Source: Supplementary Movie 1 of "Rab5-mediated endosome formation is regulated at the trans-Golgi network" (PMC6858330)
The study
The authors use mutants, drugs and live imaging of Saccharomyces cerevisiae to ask which transport routes endosomes and the yeast Rab5, Vps21p, depend on. Vps9p is an activator (nucleotide exchange factor) of Vps21p. Ent3p and Ent5p are epsin-related clathrin adaptors that work in transport from the trans-Golgi network to endosomes.

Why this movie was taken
It follows the behaviour over time of Vps9p tagged with GFP, which appears to be expressed from its own locus and promoter. Left panel (WT): wild-type cells. Right panel (ent3 ent5): cells lacking both ENT3 and ENT5. Fluorescence microscopy, one channel in greyscale; brighter means more GFP-Vps9p. There are 20 frames; the printed clock runs from 00:00 to 00:19, most likely min:s, so about 1 s per frame (the unit is not stated). No scale bar in the frames.

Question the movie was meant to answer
Where is GFP-Vps9p in the cell, how does its signal change over time, and does this differ between wild-type cells and cells lacking Ent3p and Ent5p?

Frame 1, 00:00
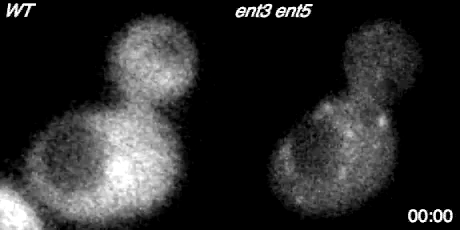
Each panel shows a budding yeast cell whose mother and bud are still joined at the neck, and the question is where these cells keep the activator of their Rab5. Vps9p makes Vps21p exchange GDP for GTP, and active Vps21p then recruits effectors that tether and fuse endosomal membranes. From other work, Vps9p is not constitutively on endosomes (PMC9507130), and its CUE domain binds ubiquitinated cargo (PMC6032885). Ent3p and Ent5p help clathrin package cargo leaving the trans-Golgi network, so removing both tests whether this route influences where Vps9p binds and for how long.

In the wild-type cell, most GFP-Vps9p appears cytosolic: it fills mother and bud and is excluded from a large round compartment, almost certainly the vacuole. One bright patch beside the vacuole, several times wider than any punctum in the mutant, could be membranes out of focus or simply thicker cytoplasm. A neighbouring cell is brighter still, so Vps9p level probably varies from cell to cell.

The ent3 ent5 cell has a dimmer cytosolic pool but several distinct small puncta, near the vacuole and at the mother's cortex close to the neck. Vps9p therefore still reaches what are probably membrane structures without these adaptors. Their identity is unknown without a second marker, and one frame cannot show their lifetimes or, without known matched exposure, differences in protein amount.

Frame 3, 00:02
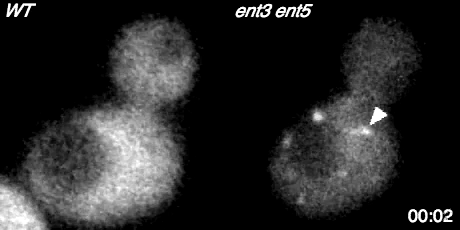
In the ent3 ent5 cell, Vps9p stays concentrated on discrete structures while these shift within seconds, as mobile endosomal or Golgi membranes would. The spot beside the vacuole on the neck side tightens into a bright, compact punctum, and fainter spots along the vacuole's far side and at the mother's base persist. The cortical punctum near the neck weakens within a second and is gone by 00:02. Two patches lie deeper in the cytoplasm at 00:01: one, toward the vacuole, was already there at 00:00, and the other is new and lies between it and the fading cortical site. By 00:02 one bright, elongated structure, marked by the authors, spans the gap between them. The cortical membrane may have moved inward and met its neighbour, or fresh Vps9p may have bound there; one-second sampling cannot separate these.

In the wild-type cell, the patch beside the vacuole loses about a fifth of its brightness in two seconds, more than the cytosol around it, and the brighter neck side of the bud dims too. No discrete structure is resolved, so a focus shift through thicker cytoplasm explains this as well as Vps9p leaving a membrane. So far, the adaptors are not needed for Vps9p to remain on puncta, though each genotype is represented by one cell.

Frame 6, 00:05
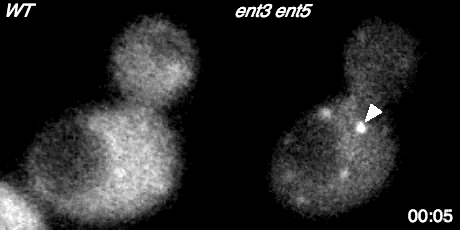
In the ent3 ent5 cell, Vps9p becomes concentrated on the marked structure, which changes from elongated to a compact, bright punctum within about a second and then stays nearly in place. An elongated membrane turning end-on or rounding up, or neighbouring endosomes clustering or fusing, could explain the shape change. Its brightening could reflect more Vps9p binding, perhaps to ubiquitinated cargo, or movement into focus. The punctum beside the vacuole lengthens briefly, shifts toward the neck and dims, while the spot on the vacuole's opposite side stays put and becomes clearer. Because these structures change in opposite directions, a uniform brightness shift cannot explain them. Their persistence over seconds fits a stable membrane compartment, although individual Vps9p molecules may still exchange with the cytosol.

In the wild-type cell, Vps9p remains mainly cytosolic; faint concentrations near the vacuole and in the bud at 00:05 are too weak and diffuse to call discrete structures.

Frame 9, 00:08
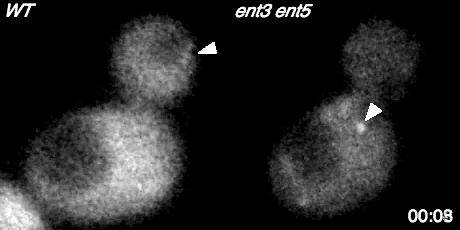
Vps9p in the wild-type cell now gathers on a discrete structure in the bud, so a wild-type cell can form such puncta too. The faint bud concentration at 00:05 becomes a broader patch at 00:06. At 00:07 it has faded, and a small punctum, marked by the authors, lies farther toward the bud tip, between the cortex and a dark compartment that is probably the bud vacuole. It is barely above the cytosol a second later. Patch and punctum may be one moving membrane or two separate ones; because the same neck side of the bud was also brighter at 00:00, the patch could instead be thicker cytoplasm or membranes out of focus.

In the ent3 ent5 cell, Vps9p stays on the marked punctum, which hardly moves but loses about a third of its contrast after 00:06. The punctum near the neck sharpens at 00:06, then spreads into a diffuse patch, and the spot on the vacuole's other side, which had been strengthening until 00:05, fades. Drift out of focus explains the spreading well; Vps9p release, probably after exchange on Vps21p, could add to the dimming. Bleaching alone is unlikely, since the cytosolic pool barely falls.

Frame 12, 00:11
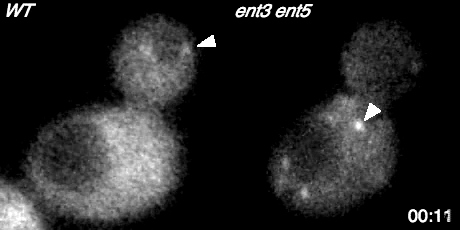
In the ent3 ent5 cell, Vps9p stays on the same marked structure, which barely moves and brightens again by 00:10, so its earlier dimming was not a lasting release. Other sites strengthen as well: one between the vacuole and the mother's far cortex, from 00:09 and apart from the vacuole spot that faded earlier, and the one at the mother's base; both remain at 00:11. Two near the neck and one at the bud cortex sharpen at 00:10, then blur or fade, so these hold visible Vps9p for only a second or two. Such sharpening in several places at once, without a brighter cytosol, fits membranes returning to focus better than coordinated Vps9p recruitment, though extra binding at the marked site remains possible.

In the wild-type bud, a weak Vps9p concentration persists between the cortex and the probable vacuole. It is a broad patch at 00:09, then a smaller spot nearer the bud tip at 00:10 and 00:11, probably one moving endosomal or Golgi membrane. Another patch appears across the vacuole at 00:11. Both genotypes therefore support puncta lasting seconds; those in the mutant stand out more against its dimmer cytosol.

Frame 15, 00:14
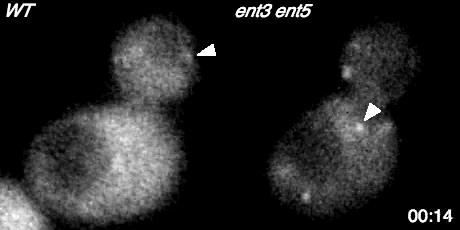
In the ent3 ent5 cell, Vps9p also becomes concentrated on a structure in the bud on the side opposite the spot of 00:10, so without these adaptors such sites still appear on both sides of the neck. A faint spot at the bud cortex near the neck at 00:12 looks drawn out along the cortex at 00:13, then becomes a bright, compact punctum at 00:14. A membrane moving into focus or new Vps9p binding could each explain this. Signal also returns at the mother's cortex near the neck, about where a punctum stood at 00:00. The marked punctum stays bright through 00:13 and loses about a third of its contrast by 00:14, but hardly moves, while the spot at the mother's base persists in nearly the same place. The spot between the vacuole and the far cortex lies closer to that base spot at 00:12, then blurs without visibly merging with it.

In the wild-type bud, the marked Vps9p concentration shifts back toward the neck at 00:12 as a compact spot, broadens a second later, and fades nearly into the cytosol by 00:14. This probably is one mobile membrane leaving focus or losing Vps9p. The patch across the bud vacuole fades at 00:12 and returns only as a weak haze, so it was not clearly lasting.

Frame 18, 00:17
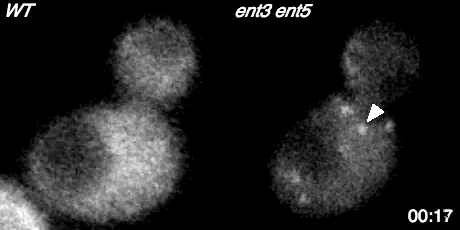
In the ent3 ent5 cell, Vps9p stays on the marked structure throughout, so that site has now held it for about 15 s with little movement. The site is weakening, however: by 00:17 its contrast over the cytosol is about half of what it was at 00:05, while the cytosol itself has lost less than a tenth, so bleaching alone does not explain the decline. Other sites come and go around it. At 00:15 a second punctum sharpens between it and the vacuole, but is largely gone a second later. Vps9p then gathers on a spot nearer the neck, faint at 00:16 and clear at 00:17. One membrane may have moved there, or two separate ones entered and left focus. A punctum at the mother's cortex also sharpens and persists, while the bud punctum dims to a weak streak along the cortex. The spot at the mother's base weakens but remains.

In the wild-type bud, the marked concentration is no longer distinguishable, and the authors drop their arrowhead. A broad patch forms on the neck side at 00:16 and spreads by 00:17 without disappearing. In this pair of cells, the marked wild-type site was shorter-lived, though a brighter cytosol and focus drift could hide weak puncta, and several mutant sites were just as brief.

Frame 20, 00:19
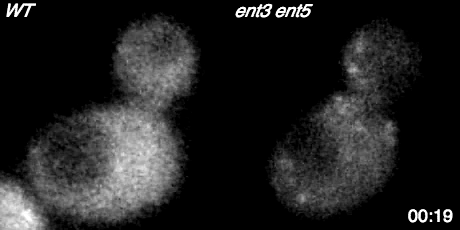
In the ent3 ent5 cell, Vps9p drops to near background at the marked structure: the punctum, already weakened to about half its peak contrast by 00:17, is indistinct at 00:18, and the authors remove their arrowhead. The spot nearer the neck spreads out in the same second, while the cortical and mother-base puncta stay sharp at 00:18, so general bleaching cannot explain the loss. Vps9p release would do so, but a faint spot close to the marked site at 00:19 makes a membrane slipping out of focus at least as likely. By 00:19 the mother's cortical punctum has spread into a weak streak, while in the bud Vps9p again forms a compact cortical punctum, with a weaker spot further along.

In the wild-type cell, Vps9p remains mainly cytosolic; the neck side of the bud stays brighter than the rest, but as a broad area, not a punctum.

Overall, Vps9p reaches discrete membranes without Ent3p and Ent5p. The marked site held it for about 15 s and the mother-base site for nearly the whole movie, against about 7 s for the marked wild-type site, yet other mutant puncta lasted only a second or two. Longer retention in the mutant is suggested, but one cell per genotype and a single focal plane cannot establish it.

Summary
Vps9p activates Vps21p by promoting GDP-to-GTP exchange; from other work, active Vps21p recruits effectors that tether and fuse endosomal membranes. In the wild-type cell, most Vps9p remains in the cytosol, excluded from the vacuole. A broad bright area beside the vacuole at 00:00 dims within two seconds and may be only thicker cytoplasm. In the bud, Vps9p collects on a weak, shifting site from 00:07, which nearly merges into the cytosol by 00:14.

In the ent3 ent5 cell, Vps9p marks several distinct puncta over a dimmer cytosol throughout. The marked structure forms where two patches lay at 00:01, is elongated at 00:02 and compact from 00:03, and holds Vps9p in nearly one place until 00:17. Its contrast fluctuates, falls to about half its peak by 00:17, and is lost at 00:18. A spot at the mother's base is visible for almost the whole movie. Other puncta are brief: one at the mother's cortex is gone by 00:02, and one at the bud cortex is clear only around 00:10. A second bud site is compact at 00:14, weakens, and is compact again at 00:19. These are probably endosomal or Golgi membranes, binding Vps9p without Ent3p and Ent5p.

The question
The movie answers partly. Wild-type Vps9p is mostly cytosolic, with one weak, moving punctum (00:07 to 00:14, faintest at 00:08). The ent3 ent5 cell keeps Vps9p on more and clearer puncta, seen well at 00:05, 00:11 and 00:15. Its marked site lasts about 15 s (00:02 to 00:17), against about 7 s for the marked wild-type site. Vps9p therefore does not need these adaptors to reach puncta, and may stay longer without them. But mutant puncta range from a second or two to nearly the whole movie, and the wild-type value falls inside that range. A punctum as strong as the marked one should usually show above the wild-type cytosol if both panels share a display scale, but weaker ones could be hidden. One cell per genotype, one focal plane and about 19 s of recording prevent a firm lifetime comparison. Without a second marker, the movie cannot say whether the puncta are Golgi or endosomes.

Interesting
First, the mutant combines a dimmer cytosol, roughly 60% of the wild-type level as displayed, with brighter puncta. Vps9p may shift from the soluble pool to membranes, or this cell may simply express less; a still brighter neighbour beside the wild-type cell shows that level probably varies between cells. Confidence is low, since exposure and display scaling are unknown. Quantify many cells at matched exposure, with immunoblots and membrane fractionation.

Second, the marked mutant site stays nearly still for about 15 s while its signal fades from about 00:13, then disappears. This could be Vps9p release as a Golgi or endosomal membrane matures, or slow movement out of focus. Bleaching alone is too small, because the cytosol loses only a few percent meanwhile. From other work, Sec7p-marked Golgi compartments last a few minutes (PMC6703704), so this movie may catch only part of such a cycle. Fast volumetric imaging with Sec7p and Vps21p markers would separate these, and FRAP would show whether Vps9p exchanges while the site persists.

Third, mutant puncta recur at the cortex of both mother and bud; one near the neck is seen at 00:00 and again, in nearly the same place, from about 00:13. They could be endosomes held near sites of uptake or cortical ER. Recurrence is clear, attachment is a guess. Follow them with FM4-64, Abp1p and ER markers, and after latrunculin.

